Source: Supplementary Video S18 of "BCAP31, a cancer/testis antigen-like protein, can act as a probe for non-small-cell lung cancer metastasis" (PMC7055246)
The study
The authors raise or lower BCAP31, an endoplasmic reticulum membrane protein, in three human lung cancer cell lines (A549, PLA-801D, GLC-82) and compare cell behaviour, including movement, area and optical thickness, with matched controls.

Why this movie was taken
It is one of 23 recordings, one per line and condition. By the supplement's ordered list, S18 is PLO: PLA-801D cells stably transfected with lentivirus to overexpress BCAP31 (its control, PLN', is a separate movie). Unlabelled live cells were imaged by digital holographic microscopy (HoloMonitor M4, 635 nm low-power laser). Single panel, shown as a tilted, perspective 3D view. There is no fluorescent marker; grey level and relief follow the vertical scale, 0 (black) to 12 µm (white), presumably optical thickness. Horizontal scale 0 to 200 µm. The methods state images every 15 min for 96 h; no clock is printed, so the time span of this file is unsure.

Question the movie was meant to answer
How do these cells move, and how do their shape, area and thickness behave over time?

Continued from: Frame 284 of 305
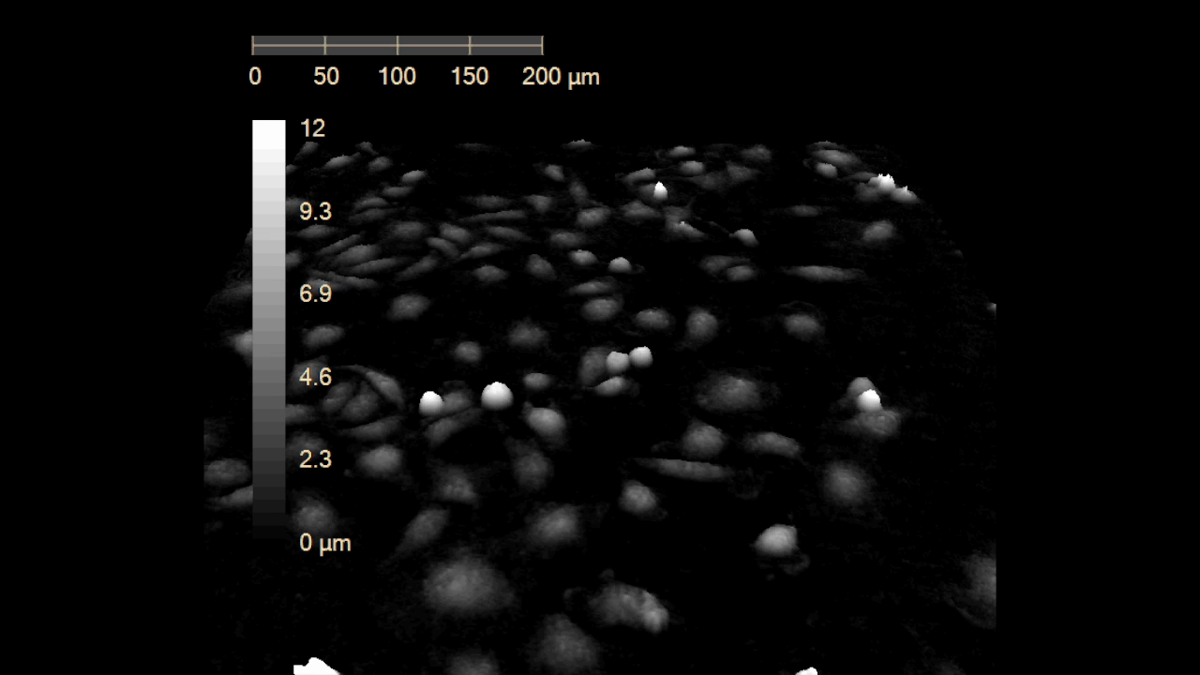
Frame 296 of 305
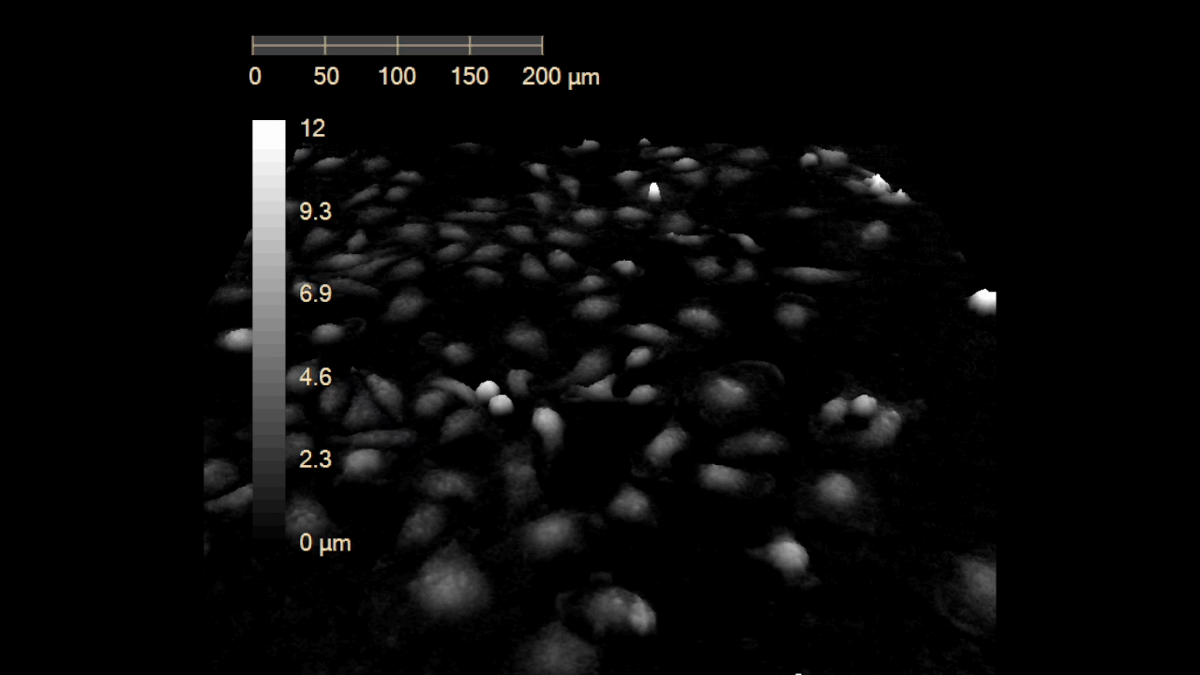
The last confirmed mitosis finishes while older daughters re-adhere. The very thick sphere left of the central pair splits into two touching bodies that are still tall, and the left-hand sister beside it finally sinks into the low layer. Behind the large, flat central cell, one daughter drops early to a peaked triangle while its sister stays spherical, then lowers too, so re-adhesion again varies between sisters. The right-hand pair separates, with one still domed.

In front of the flat central cell, a spindle makes a crawling step: its bulk shifts toward a thin sheet at one end, the opposite end draws out into a thin, curved tail, then the tail retracts. Myosin contraction and rear-adhesion release probably drive this. The flat cell itself gains a thin, curved margin, likely a lamellipodium.

The wedge-shaped cell rounds, then puts out short points without dividing, which weakens my suggestion of mitotic entry. A thick body that has come and gone at the right edge since about frame 242 now shows more of itself; it may be a loosely attached cell straddling the field edge, so its rounding cannot be judged. The rough foreground cell remains thick and two-lobed.

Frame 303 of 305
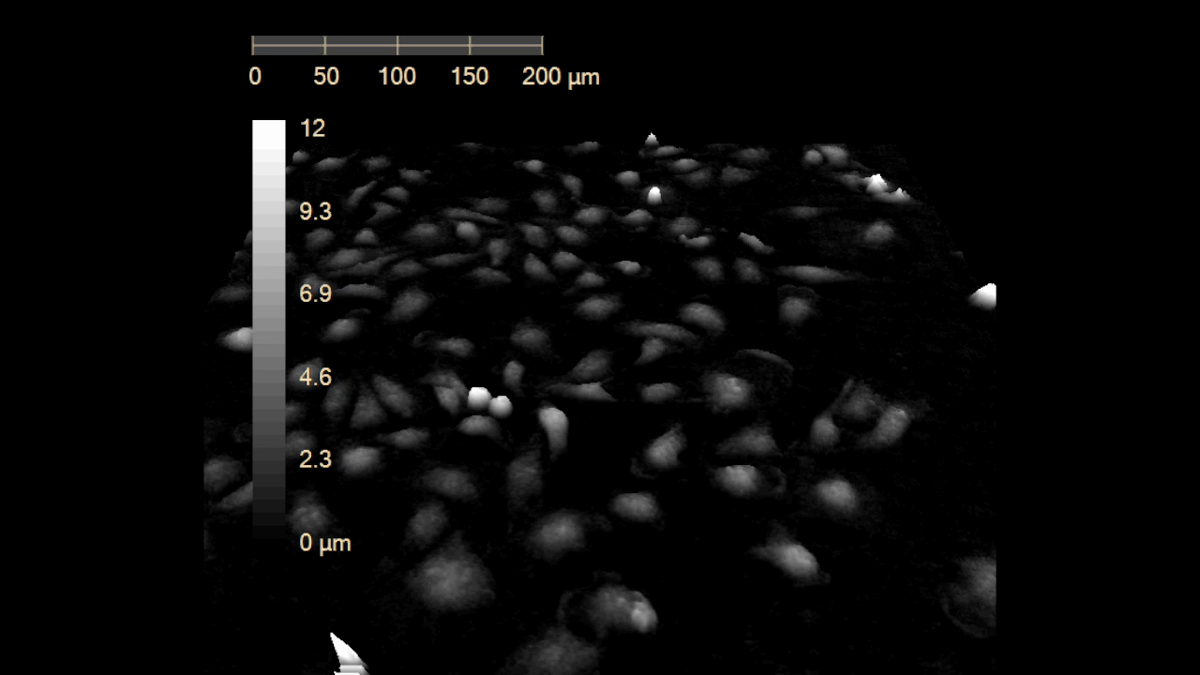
The newest daughters hold their rounded state while older ones re-adhere and regain polarity, so the population ends still cycling through division and crawling. The latest pair remains tall and touching, probably still under cortical tension. The domed sister in the right-hand pair sinks into its cluster, where a thin process has extended. Behind the flat central cell, a sister of the earlier division tapers, probably as actin protrusion settles on one axis; the triangle beside it also flattens and lengthens, but a straight reconstruction seam cuts its base, so its wedge shape is unreliable. The flat cell keeps its thin, curved margin.

The wedge-shaped cell nearer the front lengthens without dividing, favouring a passing contraction. A very tall, pointed body at the front edge has come and gone since about frame 266 and exceeds the thickness scale, so a loose cell or an edge effect is likely. The rough foreground cell stays thick, its fate unresolved.

All of this appears in one recorded step, because the file holds each image for six frames. Earlier intervals contain only two to four such steps, so changes I called quick or abrupt are resolved no more finely than that.

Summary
PLA-801D cells alternate between adherent crawling and rounded division. Actin protrusion and integrin adhesion probably spread them, while cortical tension rounds them for mitosis. The file holds each image for six frames, so it contains 52 recorded images. At the stated 15 min interval these would span about 13 h, not 96 h.

At frame 1 the population is subconfluent and mostly low. Divisions run unsynchronised through frames 14–80, as spheres cleave and daughters respread. Crawling and reshaping dominate frames 98–116, when a cell pushes out a curved sheet before its body follows and no clear cleavage is seen. Division resumes through frames 134–182, and contraction and repolarisation dominate frame 194. At frames 218–260 many cells round and cleave in overlapping waves, then recover unevenly through frame 296.

By frame 303 the population is more crowded: an automated count rises by about 25%, in line with the roughly 28 divisions seen by eye. That growth fits a span near 13 h (doubling in about 40 h) better than 96 h, though this is an inference. Rounding often reversed without division, as at frames 56, 116, 134 and 170. Two low neighbours in the most distant row became narrow and very thick without dividing. One shrank at the field edge and was gone by frame 218, so it may simply have left view; the other never respread, consistent with detachment or dying.

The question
This movie answers partly. Cells mostly move short distances, remodelling protrusions, sliding past neighbours and reorienting (frames 98, 152, 194, 296), without any obvious shared direction. Most interphase cells stay low and change between oval, spindle and wedge shapes. Rounding cells become compact while their optical thickness climbs from about 5–6 µm to the 12 µm top of the scale (frames 236–248, 260–272), then daughters thin and broaden. Passing contractions do the same more weakly without division.

Speeds and true areas were not measured; perspective distorts size, thickness is clipped at 12 µm, and optical thickness mixes height with density. The movie cannot show what BCAP31 overexpression does. The control recording, PLN', holds a similar number of images and also contains spread cells, rounded cells and paired bodies. Its count rises by about 17%, but one field each cannot assign that difference to BCAP31.

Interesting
Sister cells often respread at different times: one lowers while the other stays domed (frames 152–170, 260–296). Unequal inheritance of adhesion components or different local contacts could explain this. I am confident of the asymmetry, less of its cause. Imaging paxillin and phospho-myosin in isolated sister pairs would test it.

The unequal foreground pair became one notched body by frame 98, and a thick, rough cell persists there to frame 303 with a broad thin margin and no seen division. Failed cytokinesis with binucleation is possible, as are damage or overlapping cells. My confidence is low; a live nuclear label and a caspase reporter would separate these.

Divisions cluster in time: 13 of about 28 fall within frames 212–260, including three cells that all cleave in one recorded step (frame 224). In simulations with randomly timed divisions, so dense a run is rare, about 1 in 100, but the divisions were scored by eye and the window was chosen afterwards. Related cells with matched cycles or a shared local stimulus could explain it. Lineage tracking with a FUCCI reporter would test it.

